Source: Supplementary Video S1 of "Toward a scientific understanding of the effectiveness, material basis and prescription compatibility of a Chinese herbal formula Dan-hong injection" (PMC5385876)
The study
The authors test a two-herb injection in rodent models of disturbed blood circulation. In one model, a small brain arteriole of an anaesthetised male C57BL/6J mouse is irradiated with an 800 nm laser, through a thinned-skull cranial window, to injure the vessel wall and induce a clot.

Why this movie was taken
It is the control-group example, from mice given saline instead of the drug after laser injury; a companion movie shows the drug group. Imaging is by two-photon microscopy. Green is FITC-dextran (2000 kD) injected into the tail vein, which labels the blood plasma. Target arterioles were chosen at 18 ± 3 µm diameter. Single panel; the printed clock runs from 0 to about 20 s over 32 frames (about 0.65 s apart). Scale bar 100 µm. The paper does not say whether the clip was taken soon after irradiation or at the 30 min check after treatment, and no label marks the target vessel.

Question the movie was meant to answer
What do the laser-targeted arteriole and the blood flow in it look like without the drug?

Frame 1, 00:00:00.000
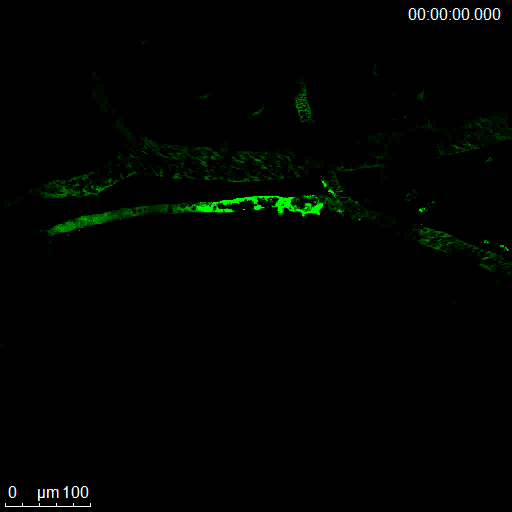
This is the surface circulation of a living mouse brain, where pial arterioles feed the cortex and venules drain it. FITC-dextran of 2000 kD is too large to cross an intact vessel wall, so it marks plasma, and blood cells appear as dark shadows because they exclude it. Laser injury to the endothelium is known to expose or activate surfaces that recruit platelets and drive fibrin formation. The movie asks how far that process obstructs an arteriole when only saline is given.

The narrow vessel is probably the target. Its lumen is only about 12 µm across in the plainer stretch, slightly under the selection range, but about 18–24 µm along a roughly 150 µm segment where dark clumps sit in intensely labelled plasma. In a comparable laser model, a clotted arteriole was recognised by a dilated segment, bright fluorescence along the wall and a nonfluorescent mass inside (PMC9198651), so the clumps could be thrombus, packed cells or both; platelets and fibrin carry no label here. Beside this segment the lumen holds dimmer, nearly cell-free plasma with a few separate cell shadows, rounded as expected if they are barely moving.

The neighbour, about 40 µm wide and probably a venule, is instead packed with slanted streaks, the usual scan signature of fast-moving red cells, so circulation nearby appears to persist. No dextran pool shows outside the vessels, which argues against a large rupture, although a faint leak would be lost in the black background.

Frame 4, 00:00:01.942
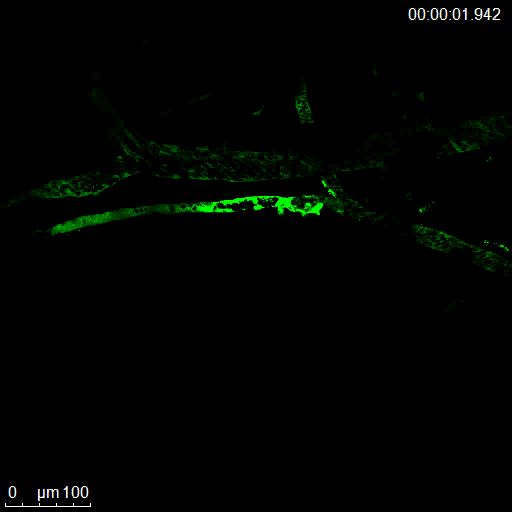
Blood in the narrow vessel is close to a standstill, but the cells beside the plug may be edging toward it. Over nearly 2 s, the clumps keep the same outlines within the dextran-rich plasma, while the few single cells in the dimmer stretch all shift about 1–2 µm in the same direction, toward the clumps. That is little more than the jitter between frames, so creep is only a suspicion so far. In healthy mouse cortex, most arteries carry red cells at 5–20 mm/s (PMC7077429), so every shadow would have been replaced between frames. The trapped dextran also stays equally strong, so fresh plasma is not visibly washing it out. A platelet–fibrin plug is the likely cause, though an aggregate of red cells could look similar without a platelet or fibrin label.

The wider neighbour redraws its streak pattern in every frame, as expected if red cells keep passing through. Systemic circulation therefore continues, and the arrest is local. No dextran leak spreads from the wall.

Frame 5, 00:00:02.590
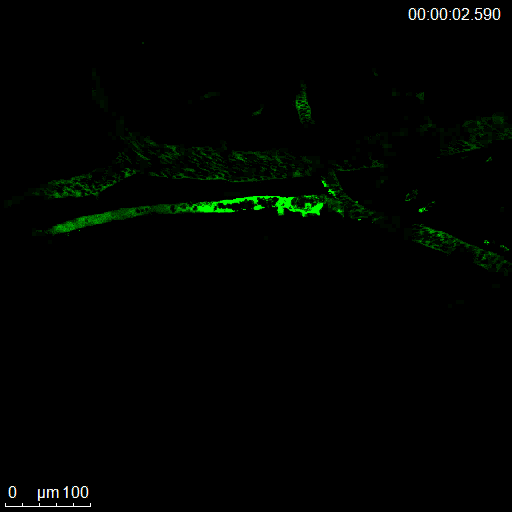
The injured vessel stays blocked over another 0.65 s, with no sign of the obstruction loosening or growing, while the blood beside it again edges toward it. The clumps keep their outlines. Every single cell in the dimmer plasma shifts the same way, from about 2 µm for those farthest out to a fraction of a micrometre for one at the dextran-rich edge. A shared direction, and a shift that shrinks toward fixed clumps, suits a column pressed slowly against a barrier better than sideways tissue movement, though one short interval cannot settle it.

Short dextran-filled spurs project from the vessel's wall beside the clumps, and they neither lengthen nor blur. They could be the stubs of stagnant side branches or dextran caught in a damaged wall; a continuing leak would be expected to spread.

Red cells keep passing nearby: the wide neighbour's streaks are redrawn again, and the cell pattern also changes in the branch just beyond the clumps, while bright spots at that branch's edge stay put. Those spots may be dextran retained at the wall.

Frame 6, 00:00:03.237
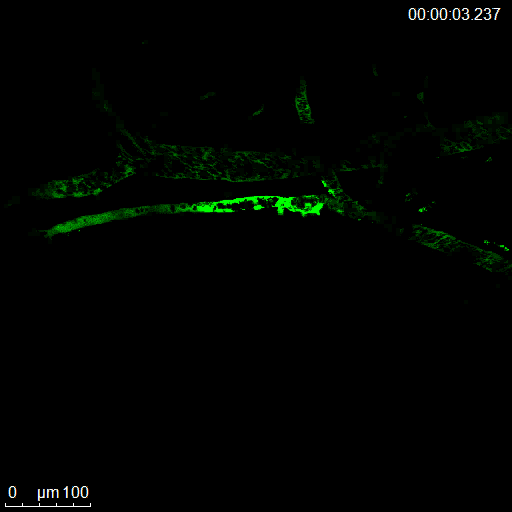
The injured vessel remains occluded, and the slow approach of cells to the plug pauses. The single cells in the dimmer plasma hold their places to within about a micrometre, or slip back slightly at the outermost one, while the clumps keep their outlines. The midway and inner cells still lie about 2.5–3 µm closer to the clumps than at the start, so the earlier shifts have not been undone; the pause may be pressure- or breathing-related jitter on a slow creep.

The boundary between intensely labelled plasma around the clumps and dimmer plasma beside them stays put. Dextran of 2000 kD diffuses only a few micrometres in this time, so diffusion alone would barely blur that boundary, and a creep this slow would not smear it either. The brightness step probably reflects dextran concentrated or bound within the clot region, although vessel depth could contribute.

In the wide neighbour, the streaks are redrawn and continue around the junction with its side branch, so red cells still move there. No leak or new clot growth is visible.

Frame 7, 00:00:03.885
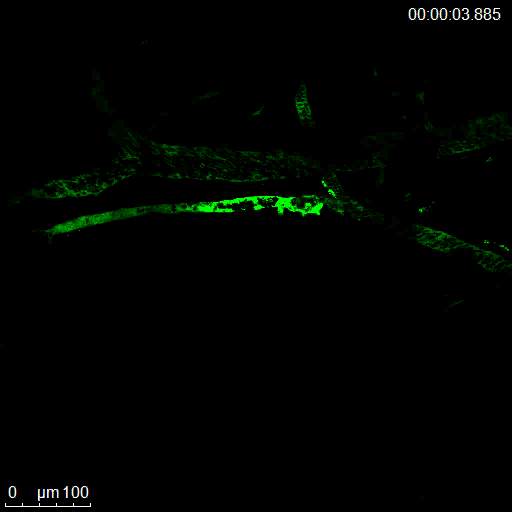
The injured vessel is still blocked, and the blood beside it resumes its slow approach to the plug. The outlying shadow in the dimmer plasma moves about 2.5 µm toward the clumps, and the cells between follow by about 1 µm, while the clumps hold still. Order is kept, so the column is being pushed along gently as a whole and not mixing.

Sluggish blood extends well beyond the clumps to the vessel's far end, where it tapers out of view. The taper may mark small branches or the vessel leaving the focal plane; either way, no visible stream of cells enters from there. Healthy pial arterioles can be refilled through collaterals, but no such rescue is evident here.

At the opposite end, the static clumps lie right beside the branch whose cell pattern keeps changing. If the two vessels join, flow past the junction probably limits how far the stagnant column extends; if they merely overlap, the boundary has no such meaning. The wide neighbour remains perfused, its slanted streaks redrawn again.

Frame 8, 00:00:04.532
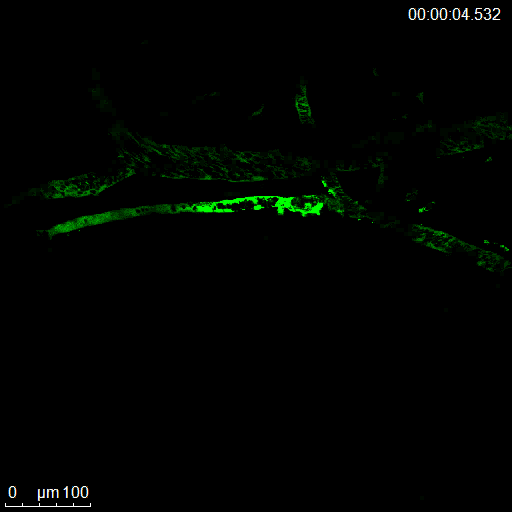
The injured vessel is still occluded, and the blood beside it slips back slightly. The outlying shadow retreats nearly 2 µm from the clumps, and the cells nearer them move by half a micrometre or less. All remain closer to the clumps than at the start (about 3.5–4 µm for the midway and inner cells after 4.5 s). The trapped column therefore seems to creep forward with small steps back, as it might if a pulsing pressure reached it from the far end, or if slight tissue motion were added to a steady drift. The clumps hold their outlines.

The side branch joining the wide neighbour offers a useful comparison. Its red cells now appear as closely packed, rounded outlines in a new arrangement, rather than as streaks. They are therefore moving, possibly more slowly than those in the main channel, where slanted streaks persist, although a vessel's angle to the scan also affects this. Normal perfusion thus replaces the cell pattern within 0.65 s, whereas cells in the injured vessel can be followed one by one. No new leak or clot growth is visible.

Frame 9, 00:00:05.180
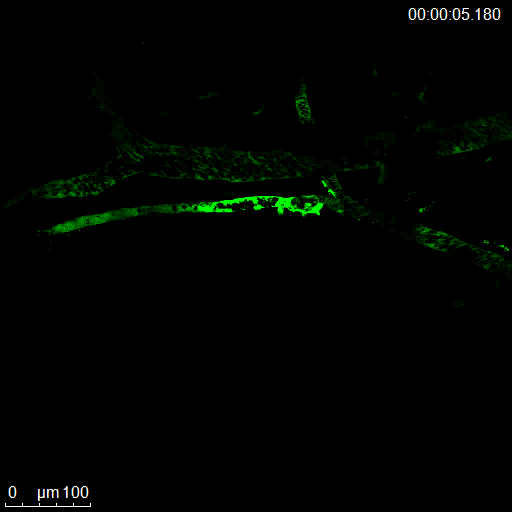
The blood trapped in the injured vessel steps toward the plug again. The outlying shadow near the tapered end, which had slipped back, moves over 2 µm closer to the clumps, the midway and inner cells follow by about 1–1.5 µm, and the clumps hold still. Since each backward slip is smaller than the advance before and after it, the column is creeping with a slight rocking on top, not simply rocking in place.

Displacement that fades toward fixed clumps is what a column pressed against a leaky barrier would show if arterial pressure still reached it from the far end, with some plasma escaping ahead. Respiratory tissue movement could supply the rocking. At 0.65 s per frame, a mouse heartbeat cannot be resolved.

At the end beside the junction, the dark mass and its dextran-rich border keep their pattern, so the flow passing in the neighbouring branch does not visibly erode it. The wide neighbour and its side branch again show new cell patterns, confirming continued perfusion.

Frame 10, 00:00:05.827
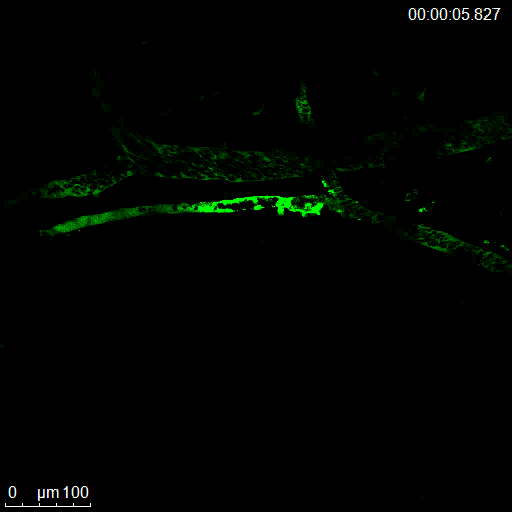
The plug still holds, and the blood beyond it keeps creeping toward it. The outlying shadow and the midway cells each advance by about another micrometre, and the cells nearest the dextran-rich region by about half that; the clumps do not move. There is no return stroke this time, so the drift outweighs any rocking.

The end beside the junction stays as fixed as the rest of the plug: its dark mass, bright border and spurs keep their places although red cells pass in the branch right next to it. Whatever binds this material therefore resists the passing flow, as expected of a thrombus consolidated by platelets and fibrin, although neither is labelled.

In the wide neighbour, new streaks curve from a faint branch into the main channel, as expected where laminar streams meet or divide. No leak has appeared.

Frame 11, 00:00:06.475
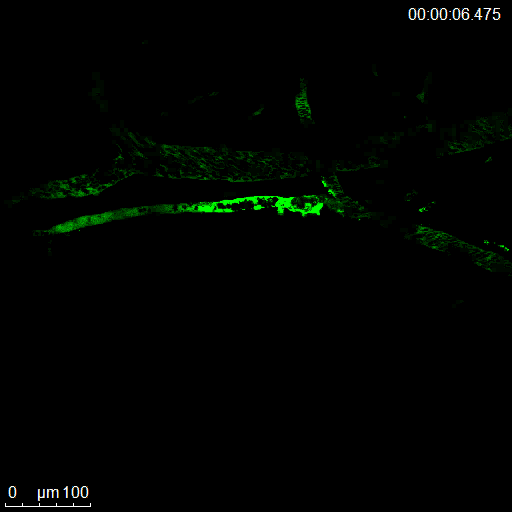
The injured vessel stays occluded, and for one interval the blood trapped beside the plug is almost as still as the clumps. The outlying shadow and the single cells nearer the dextran-rich region all keep their places to within about a micrometre, without giving back their earlier advance: the midway and inner cells remain about 6 µm closer to the clumps than at the start, an average near 1 µm/s. A pause this short is what a 1 µm/s creep with micrometre jitter would show, so it does not mean that the creep has stopped.

In the wide neighbour, its side branch, the branch beyond the plug and the short vessel above, red cells are again in new arrangements, so blood passes through all of them within each 0.65 s. Streaks and rounded outlines vary between these vessels without a shared change, so the pattern alone does not tell whether flow speeded up. The stagnant column shows no response to any of it. No leak or clot growth is visible.

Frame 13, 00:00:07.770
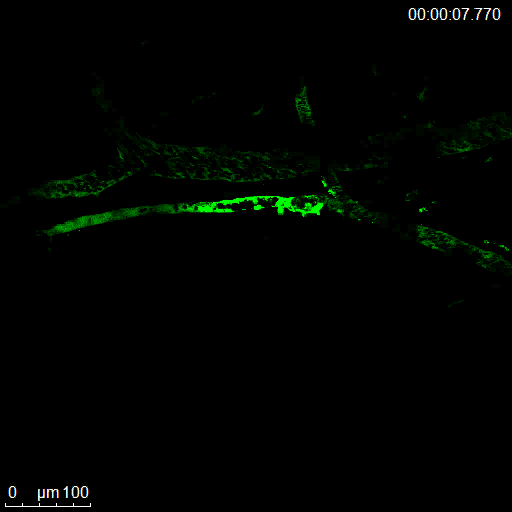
The plug still holds after another 1.3 s, and the blood trapped beside it resumes a slight advance. The single cells in the dimmer plasma end about 0.5–1 µm closer to the clumps, which keep their outlines. Each step is near the limit of what can be seen, but the steps keep adding up: the midway and inner cells are now about 7 µm nearer the clumps than at the start. A one-off adjustment would not accumulate in this way.

At the junction end, the dark mass and its dextran-rich border are unchanged. Blood moving through the adjoining branch therefore neither penetrates nor visibly erodes this end of the plug.

Red cells in the wide neighbour and the short vessel above are again rearranged, with streaks in one and a mesh of outlines in the other. Perfusion there continues, but local cell packing and scan timing affect these patterns as much as speed does. No leak or clot growth is visible.

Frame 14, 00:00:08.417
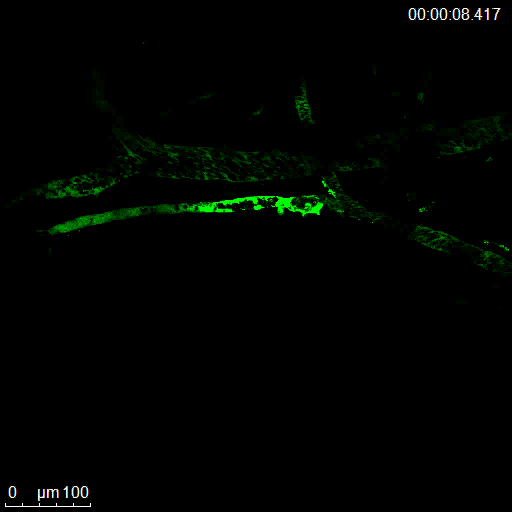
The plug still blocks the injured vessel, and the blood trapped beside it takes another step toward it. The outlying shadow near the tapered end sits over 2 µm closer to the clumps, the midway and inner cells about 1 µm closer, and a cell at the dextran-rich edge about half a micrometre. The clumps and tiny dextran spots just outside the wall stay put, so sideways tissue motion cannot explain the advance.

The steps shrink toward the clumps, as they have before, so cells near the plug are being caught up by those behind. The lumen keeps about the same width along this stretch, which suggests that some plasma leaves between the cells and the plug, through the plug, an unseen branch or a damaged wall.

In the wide neighbour, red cells draw new slanted streaks, and lines from the faint upper branch curve into the main channel, as expected for laminar streams at a junction. The side branch keeps rounded cell outlines and the short vessel its mesh, so these vessels do not change together. No leak or clot growth is visible.

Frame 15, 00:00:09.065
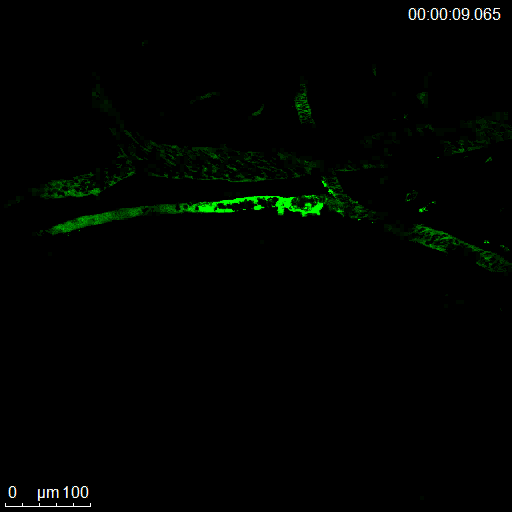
The plug still holds while the trapped blood keeps pressing toward it: the outlying and midway cells advance about 2 µm and the inner ones over half a micrometre. The clumps do not move. The spurs along the clumps keep their shape, and no dextran spreads outward from them, so a stable pocket of trapped plasma remains more likely than an active leak.

A small ring-like outline shows more clearly in the tissue beyond the plug, while bright spots beside the far branch fade. The ring has strengthened and faded before, every two or three frames, and the spurs brighten in step with it. Opposite changes in separate structures on a common rhythm of about 1.6 s probably mean that the tissue moves slightly through the focal plane, perhaps with breathing, rather than that dextran leaks. Such movement can add jitter to cell positions, but it cannot explain an advance that accumulates in one direction.

Red cells continue to pass nearby: the short vessel, the wide neighbour and the branch beyond the plug all redraw their patterns. Perfusion therefore persists right up to the blocked segment without visibly reopening it.

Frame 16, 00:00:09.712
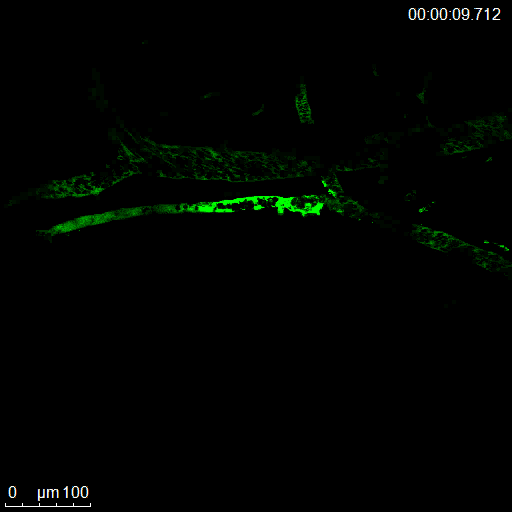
The plug still holds, and the blood beside it pauses: the clumps, the spurs and the single cells keep their places to within about a micrometre, without undoing the earlier creep.

The small ring-like outline beyond the plug fades again, while the bright spots along the far branch return. This reversal within 0.65 s continues the rhythm seen before, supports slight tissue movement through the focal plane, and argues against dextran leaking or clearing there. The tapered end of the injured vessel shows a faint fork, as it has in some earlier frames. Its signal lies at the edge of detection, so fine side branches are possible but the taper could equally be the vessel leaving the focal plane. No cells visibly enter through it.

Perfusion continues around the blockage. Red cells draw sharper, curved streams from the faint upper branch into the wide neighbour, whereas the branch beyond the plug shows more rounded outlines, so local flow or cell packing differs between them during this scan.

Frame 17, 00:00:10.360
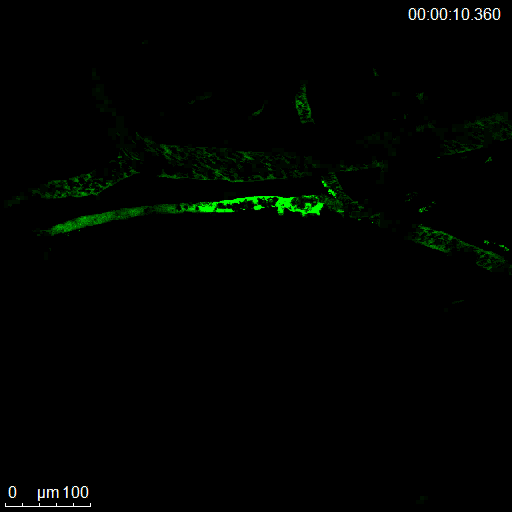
The plug has now held for just over 10 s, about half the recording, while the blood trapped beside it has crept steadily toward it. In the latest interval the outlying shadow advances about 3 µm, the midway cells about 1.5 µm and the inner ones about 1 µm. Since the start, the midway and inner cells have gained about 10–12 µm, a cell at the dextran-rich edge about 4 µm, and the clumps nothing measurable. The speed therefore falls from over 1 µm/s far from the plug to about 0.4 µm/s at its edge, so the column is being compacted against a fixed barrier. Trapped dextran remains strong, with no sign of fresh plasma washing through.

The faint fork at the tapered end dims, and a separate trace appears just beyond it. Both are too faint to interpret as filling or emptying of branches, and no stream of cells accompanies them.

Nearby perfusion continues. Curved streams at the wide neighbour's junction become shorter and more broken, yet slanted streaks persist in its main channel, and the short vessel's pattern becomes less regular. These unmatched changes favour local differences in cell packing and scan timing over a shared surge.

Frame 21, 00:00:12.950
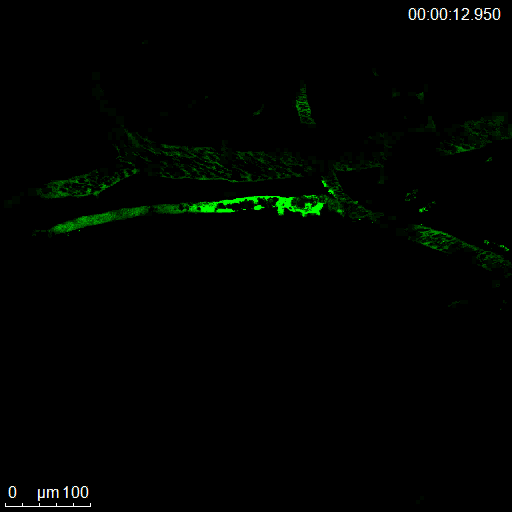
The injured vessel remains functionally blocked, and its trapped blood keeps creeping toward the plug. Over 2.6 s the outlying shadow advances about 4 µm, the midway and inner cells about 3–4 µm, and a cell at the dextran-rich edge nearly 2 µm, with only brief small steps back. The clumps and the tiny dextran spots outside the wall stay put, so tissue motion does not explain the shift.

At roughly 1–1.6 µm/s, this is thousands of times slower than the 5–20 mm/s of most healthy mouse cortical arteries (PMC7077429). Plasma may be seeping through a slightly porous plug, into side branches or through the injured wall, drawing cells against the obstruction; that would make the tapered end the higher-pressure side. A slight narrowing of the lumen could also displace plasma. Either way, the cells move as an orderly, slowing file, and almost nothing useful is delivered.

The wide neighbour stays perfused, its streaks breaking up and then lengthening again. No leak is visible.

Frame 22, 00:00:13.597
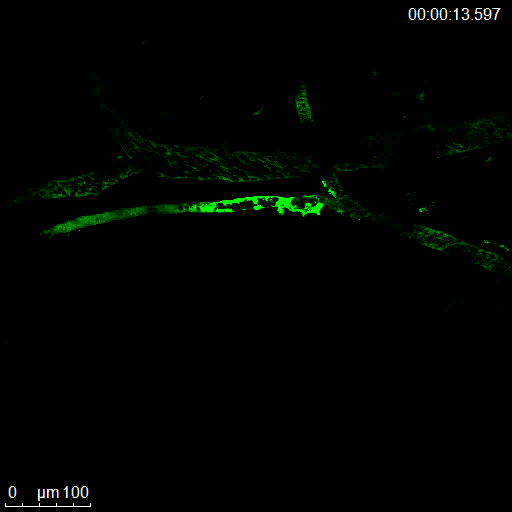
The plug still holds, and the creeping column eases back slightly. The single cells in the dimmer plasma slip about 0.5–1 µm away from the clumps, including the one at the dextran-rich edge, as in earlier brief recoils. The recoil is small beside the 12–14 µm gained by the midway and inner cells since the start, so it looks like a ripple on the creep and not its end. Slight tissue motion or a pressure change reaching the column could produce it.

At the tapered end, labelled plasma now reaches about 10 µm farther, joining up with part of the faint trace seen there before. Plasma entering from a fine branch could do this, but the cells downstream make no matching advance, so a slight focus shift is more likely. The signal is very faint, so it only hints that the lumen continues beyond the taper.

In the wide neighbour, red cells draw streaks in a new arrangement and its side branch shows fresh cell outlines, so perfusion continues around the blockage. No leak is visible.

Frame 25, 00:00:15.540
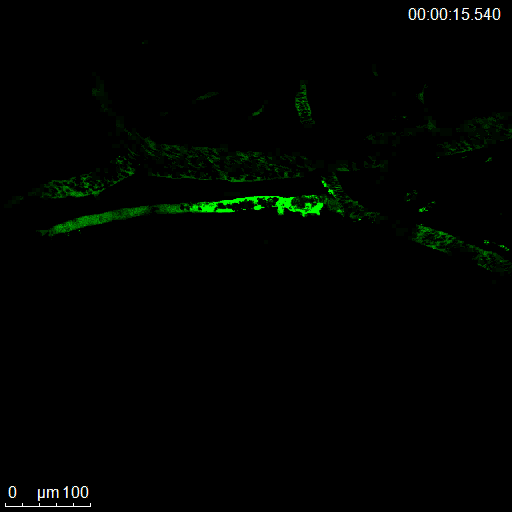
The plug still holds, and the blood beside it continues to creep toward it. Over 1.9 s the midway cells and the cell nearer the dextran-rich region each advance about 2 µm, and the one at the edge about 1 µm, while the clumps hold still. The more strongly labelled plasma behind the midway cells follows them. The whole file of cells is therefore moving, with the leading ones slowed against the plug, and the spaces between the inner cells and the edge are closing.

Probably some plasma filters past the packed cells or leaves through an unseen branch, while cells too large to follow collect behind. Local narrowing of the lumen could also contribute. Such a trickle would restore almost no useful flow.

A short, capillary-like segment near the wide neighbour appears, fades and returns, and the taper's faint extension changes shape; slight focus shifts explain both better than refilling. The wide neighbour's red-cell streaks shorten and break but keep being replaced, so its perfusion continues. No leak or clot growth is visible.

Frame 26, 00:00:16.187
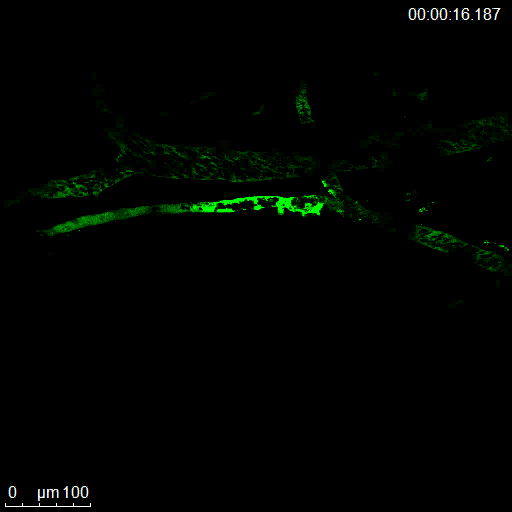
The plug still holds, and the creep toward it continues at its usual pace. The midway and inner cells each advance about 1 µm, the outlying shadow slightly more and the cell at the dextran-rich edge about half a micrometre. One such step is close to the jitter between frames, but all agree in direction and fit the 1 µm/s or so averaged so far. The clumps do not yield.

Red cells in the wide neighbour again draw longer slanted streaks, and lines from the faint upper branch run clearly through the junction, where they were broken before. Flow there may be faster during this scan, although cell packing can also change the pattern, and the blocked column shows no distinct response. The capillary-like segment fades again while a faint one appears elsewhere, which fits slight focus shifts better than vessels emptying and filling. No leak or clot growth is visible.

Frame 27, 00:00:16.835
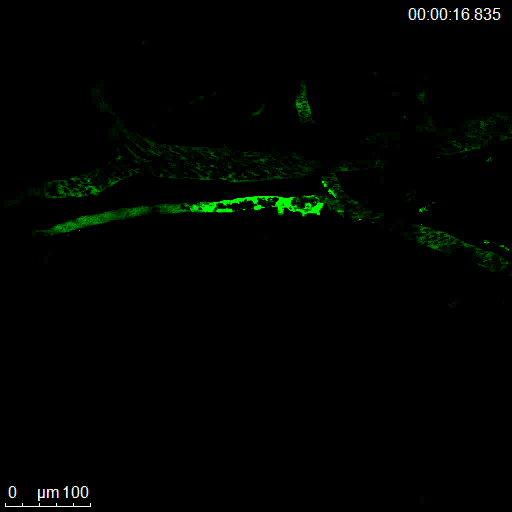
The plug still holds, and the creeping column pauses. The outlying and midway cells keep their places, and the one nearer the dextran-rich region slips back by about half a micrometre. Such pauses have come between advances throughout, and the midway and inner cells still lie about 15–18 µm nearer the clumps than at the start. The average drift, near 1 µm/s, is therefore not contradicted by one quiet interval. Its small stop-and-go component could come from breathing-related motion or a pressure ripple reaching the column.

Perfused vessels again redraw their cell patterns: the short vessel, the branch beyond the plug and the wide neighbour's side branch all show new arrangements of red cells. They do not change in a common way, so a shared rise in flow cannot be read from them. The trapped blood does not visibly respond, and no leak or clot growth appears.

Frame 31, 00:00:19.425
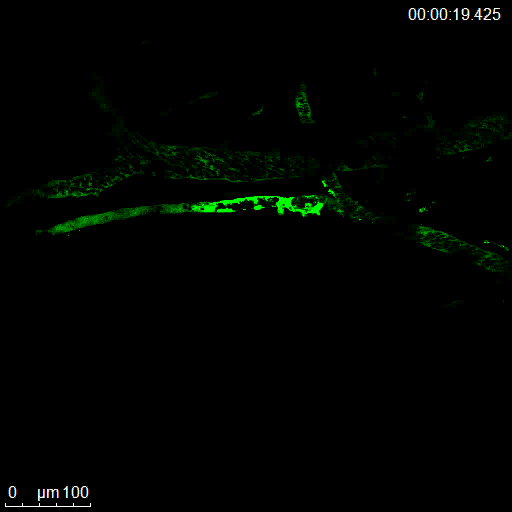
The plug still holds after more than 19 s, and the blood beside it keeps pressing slowly toward it. Over 2.6 s the outlying shadow advances about 5–6 µm, the midway and inner cells about 3 µm and the cell at the dextran-rich edge about 2.5 µm, while the clumps and spurs keep their outlines. In the last 0.65 s all move the same way, by about 1–2 µm. The leading cells now crowd against the dextran-rich edge, where spaces between them have closed. Seepage of plasma past packed cells or into an unseen branch would do this, although the route is not visible.

Red cells continue to pass through the wide neighbour, its side branch and the branch beyond the plug, redrawing their patterns each time. In this saline-treated mouse, the arteriole therefore stays functionally blocked within a circulating network, with no visible reopening, leak or clot growth. Since the delay after injury is unknown, the clip cannot show how long the blockage lasts.

